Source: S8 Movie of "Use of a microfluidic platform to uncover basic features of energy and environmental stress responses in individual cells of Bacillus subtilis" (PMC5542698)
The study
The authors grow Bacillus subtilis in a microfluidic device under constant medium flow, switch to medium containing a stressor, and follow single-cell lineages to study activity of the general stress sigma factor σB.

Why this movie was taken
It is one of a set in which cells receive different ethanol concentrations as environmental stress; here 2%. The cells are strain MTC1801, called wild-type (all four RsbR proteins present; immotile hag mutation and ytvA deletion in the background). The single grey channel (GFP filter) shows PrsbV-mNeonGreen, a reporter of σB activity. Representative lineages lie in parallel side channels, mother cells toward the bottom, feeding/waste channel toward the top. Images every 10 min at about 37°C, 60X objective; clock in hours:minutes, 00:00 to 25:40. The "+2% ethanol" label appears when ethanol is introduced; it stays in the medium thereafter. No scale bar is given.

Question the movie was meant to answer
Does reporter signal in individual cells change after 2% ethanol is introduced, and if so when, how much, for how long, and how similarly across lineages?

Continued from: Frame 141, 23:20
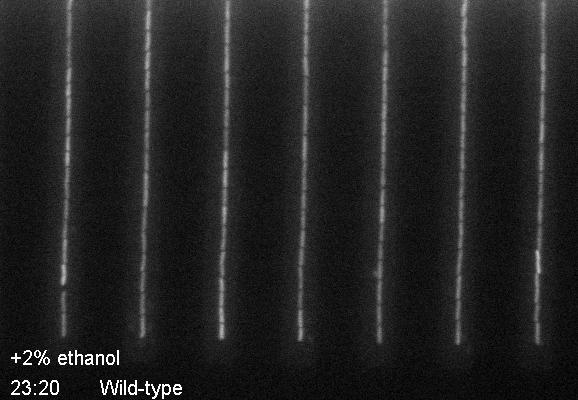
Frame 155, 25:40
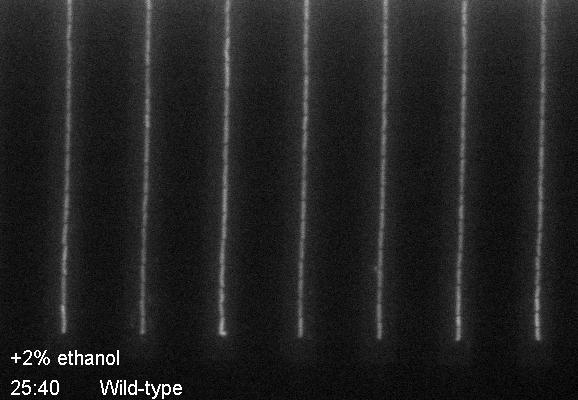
The cells end the movie, more than 16 hours into continuous ethanol, still releasing σB independently, with most at low output. The seventh lineage's bright cell becomes a longer, dimmer block by 23:40, and the fifth's bright segment reaches the open end by 24:10. The third lineage's mother end, in contrast, stays bright in PrsbV-mNeonGreen until 25:20, almost three hours, its second long episode. Growth would dilute stable reporter more than tenfold in that time, so those cells must have kept making it or fired repeatedly; by 25:40 mainly the innermost tip stands out. The first lineage's mother end brightens by 24:30, and those of the sixth and seventh modestly by 25:20.

Bright edges in the third, fifth and seventh imply a doubling time of 37 to 41 minutes, confirming slower growth than early in ethanol. The first file's gap closes by 24:10 as cells fill it.

Overall, 2% ethanol gives a shared, roughly twofold and graded pulse lasting a little over an hour, accompanied at its start by a brief check on growth, then asynchronous episodes against a modestly raised background. The later episodes probably arise because low stress signalling leaves each cell near the RsbW threshold.

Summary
Stressosomes hold RsbT until stress frees it to activate RsbU. Dephosphorylated RsbV then captures RsbW and releases σB, which PrsbV-mNeonGreen reports. That pathway is known from other work; the movie shows only the reporter and growth.

Before ethanol, all seven lineages stay dim, with occasional single-cell pulses that are diluted and carried outward as cells double in about 25 minutes. From about 06:00 to 09:00 every file brightens by roughly half while growth slows to about 30 minutes per doubling, so the baseline is not flat. The ethanol label appears at 09:00, but the cells do not react until 09:30 to 09:40, when growth nearly stops for about twenty minutes and reporter begins to rise in every lineage. New medium probably reached them only then; in a later set-up from this laboratory the delay was about 50 minutes (PMC9765535). Growth recovers by 10:10 to 10:20, reporter peaks, and dilution removes most of it by 11:10 to 11:20, so RsbW has probably recaptured most σB although ethanol remains.

Lineages stay dim to about 12:50. Brighter blocks reappear from 13:20, and from 15:30 individual cells brighten sharply beside dim neighbours. Most episodes fade as descendants grow outward, but the third lineage's mother end has two long ones, about 18:50 to 21:00 and 22:30 to 25:20. Doubling late in the movie takes about 37 to 41 minutes.

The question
The movie answers the question well for the early response. Reporter rises in all seven lineages from 09:40, peaks at 10:10 to 10:20 and returns close to its earlier level by 11:20 (compare 09:30, 10:10 and 11:10). File averages reach about 2.2 times the level at the label, from 1.9- to 2.9-fold between lineages. The response is thus synchronous and transient but graded, and weakest in the fifth lineage. In companion movies, cells lacking RsbU show almost no rise at that time, 1% ethanol gives no clear pulse, and 4% gives a larger one that stays high.

The later response is asynchronous. Segments at least 1.5 times their file's level appear in about 23% of observations from 14:40, against 4% before ethanol and 4% in ethanol-treated cells lacking RsbU. This supports a contribution from the ethanol pathway, though lineages were chosen and are few. A slow rise in overall brightness also occurs without RsbU, so it is not safe evidence of σB activation. Intensities are uncalibrated.

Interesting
1. Growth nearly stops at 09:30 to 09:50 as reporter first rises, then recovers fully. A transient ethanol shock or a flow disturbance at the switch could explain it; the companion 1% and 4% movies show no such pause, although at 4% growth slows lastingly. Confidence is high for the pause, low for the cause. A mock switch with a dye in the medium would separate them.

2. The third lineage's mother end has two episodes of two to three hours while most others fade. Its cells either sustain σB output or fire repeatedly, perhaps because that mother has aged or carries an altered RsbW balance. Confidence is moderate for continued synthesis, low for the cause. Faster imaging of many mother cells, with RsbW and RsbV tagged, could test this.

3. The sixth file loses most visible cell boundaries from about 15:00 to 19:20 while growing normally, then regains them. A switch to chained or longer cells, inherited through the mother, could explain this. Confidence is high for the pattern, moderate for its meaning. A membrane stain with a reporter for autolysin genes would test it.

